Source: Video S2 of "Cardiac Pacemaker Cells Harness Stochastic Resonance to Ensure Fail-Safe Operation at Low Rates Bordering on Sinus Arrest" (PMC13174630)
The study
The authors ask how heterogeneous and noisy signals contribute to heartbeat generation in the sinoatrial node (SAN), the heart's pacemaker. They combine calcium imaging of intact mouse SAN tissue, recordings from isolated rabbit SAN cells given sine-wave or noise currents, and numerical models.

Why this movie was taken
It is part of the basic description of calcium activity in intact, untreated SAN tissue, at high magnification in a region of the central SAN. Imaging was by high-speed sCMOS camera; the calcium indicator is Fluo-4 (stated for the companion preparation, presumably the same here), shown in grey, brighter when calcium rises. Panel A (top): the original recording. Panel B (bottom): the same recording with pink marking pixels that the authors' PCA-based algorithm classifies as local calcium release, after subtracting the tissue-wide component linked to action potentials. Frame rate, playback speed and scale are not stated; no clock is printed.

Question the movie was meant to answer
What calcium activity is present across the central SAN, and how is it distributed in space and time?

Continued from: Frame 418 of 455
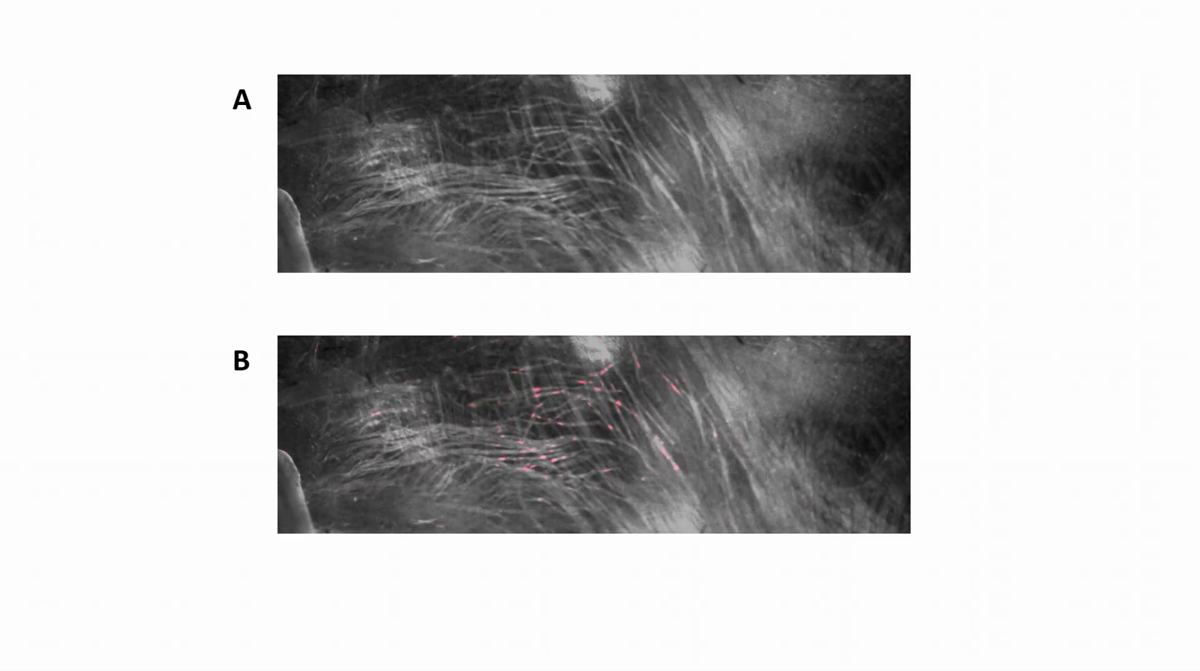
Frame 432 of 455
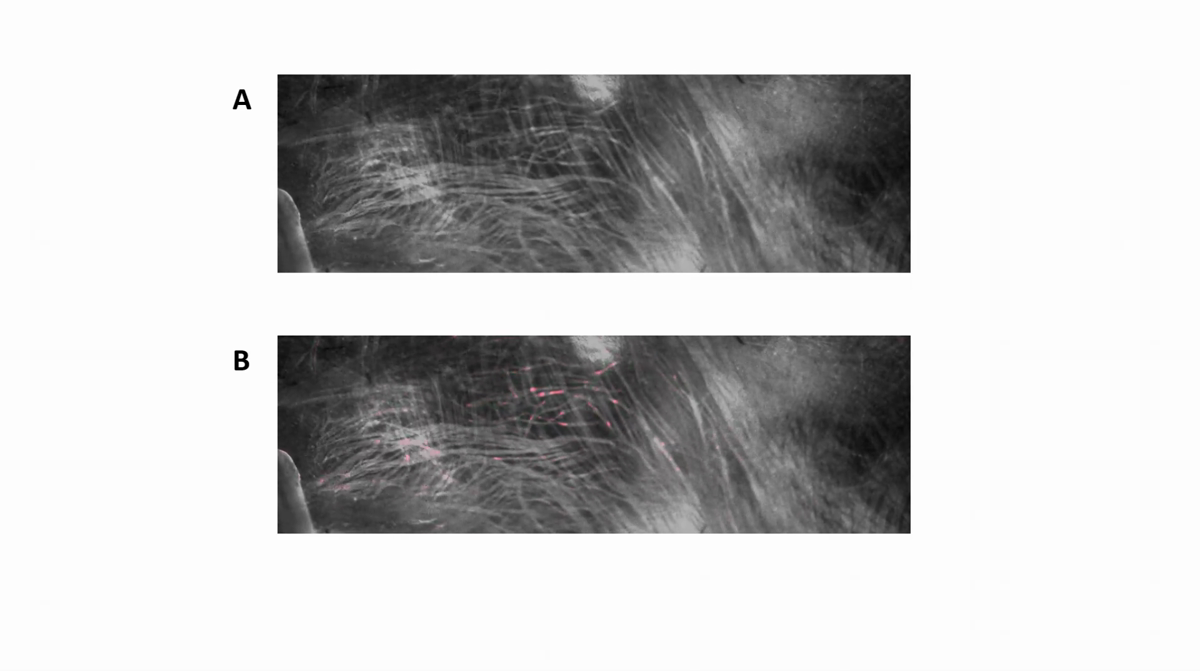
The pacemaker cells finish clearing calcium and fire again on the same rhythm, and the oblique strand completes its strong turn. Its streaks consolidate into one long patch, also bright in the raw recording, which holds while the bundle dims and shrinks just before the far end fires. That continues an alternation unbroken through the movie so far and fits release or recovery that differs between successive beats.

The bundle's nearer half loses most marks, leaving a row on one lower strand, where a slow wave is close to the end of its run. A central meshwork site extends into a streak late in the decline and survives into the new beat, brightening in the raw recording while the shared signal falls, so active ryanodine-receptor release is likely there. The streak beside the bright tissue patch is back, five beats after its last return.

The far end's few small sites stay small until it brightens and gains broad marks. No detected build-up there starts this beat, although brief release between frames, or entry of excitation from outside the field, cannot be excluded.

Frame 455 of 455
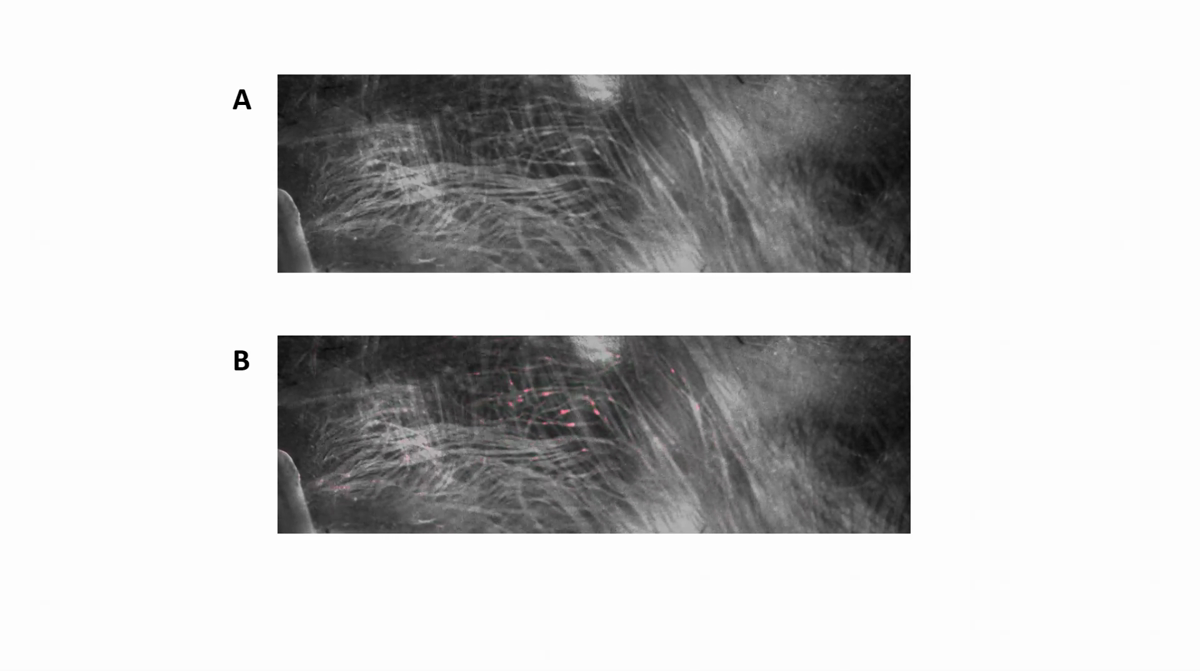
The pacemaker cells complete a last beat and fire again after about 23 frames, and the oblique strands take the expected weak turn. They carry only a chain of small sites early in the decline, mostly gone before the upstroke. The bundle's excess again clusters centrally, as in the weak beat two cycles ago, so the two regions alternate out of step.

The meshwork follows its slow waves. The upper-strand wave is nearing the place where its predecessors ended. Many sites multiply as Fluo-4 falls, and a curved strand near the oblique tissue carries a long streak, part of it a wave that entered from the strand's lower end; it outlasts the bundle's excess and shrinks at the upstroke. A site beside it remains, also bright in the raw recording. These sites move or brighten while the shared signal falls, so release explains them better than slow clearance.

The far end is almost unmarked just before it brightens. Across the movie, a steady shared rhythm coexists with local alternation and with waves that cross several beats, without visible evidence that these local signals start each beat.

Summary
Mouse sinoatrial pacemaker cells fire as a coupled network while handling calcium differently from strand to strand. From other work, L-type channels and ryanodine receptors raise calcium with each action potential, and SERCA and the sodium-calcium exchanger clear it. The movie catches the end of one transient, then 20 upstrokes from frame 20 to frame 454, spaced 22 to 23 frames apart.

In each cycle the bundle's far end, away from the oblique strands, brightens first, and the rest follows in under about one frame. Excess calcium then appears in the bundle's nearer half and in the meshwork and oblique strands during the decline. This order favours staggered excitation, probably through gap junctions.

Two further patterns run on this rhythm. Slow calcium waves creep along meshwork, oblique and lower bundle strands, about their own length per beat, some for more than five beats (frames 1–132, 145–277 and 327–455 on one strand). One oblique patch and some central bundle strands alternate strong and weak from beat to beat, out of step with each other.

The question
The movie answers this well in part. Calcium activity combines a regular shared transient with local signals of at least three kinds: brief excess locked to each decline, mainly in the bundle; beat-to-beat alternation at fixed sites; and travelling waves, mainly in the meshwork. About 60–80% of the meshwork's marks lie on tracked waves. Local excess is sparse in the diffuse tissue.

The waves are visible in the raw recording. They move, keep their strength and often brighten while the shared signal falls, so active release, probably passed between ryanodine-receptor clusters, explains them better than slow clearance. The bundle's beat-locked marks remain ambiguous, because delayed beats or longer transients also leave excess after subtraction. Local growth precedes most upstrokes, but total marking falls and the beat starts elsewhere, so triggering is neither shown nor excluded. Without a frame rate or scale, real rates and speeds are unknown.

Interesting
1. Slow waves cross several action potentials without being reset, advancing hundreds of times more slowly than the beat's excitation. Two met on a curved strand and vanished (about frames 286–330), as regenerative waves do. Strands may be reused after about five to eight beats. The wave-bearing cells could be weakly excited pacemaker cells or interstitial cells. Confidence: high for the waves, low for cell identity. Test: block ryanodine receptors, record voltage with calcium, and stain the field for HCN4 and glial markers.

2. The oblique patch alternated in all 20 beats, without a break. Its strong transient outlasted most of the cycle while adjacent tissue and the overall rhythm did not alternate; central bundle strands took the opposite turn. Store or ryanodine-receptor recovery may need two beats. Confidence: high for the pattern, low for the mechanism. Test: change rate, ryanodine receptors or SERCA while measuring single-cell calcium and voltage.

3. The bundle's far end led every upstroke and usually gained brief marks then, without an earlier build-up. Some marks may therefore report early excitation and not spontaneous release. Confidence: high for the order, moderate for the reading; excitation may enter from outside the field. Test: map voltage and calcium over a wider field at higher speed, and run the algorithm on simulated beats without local release.

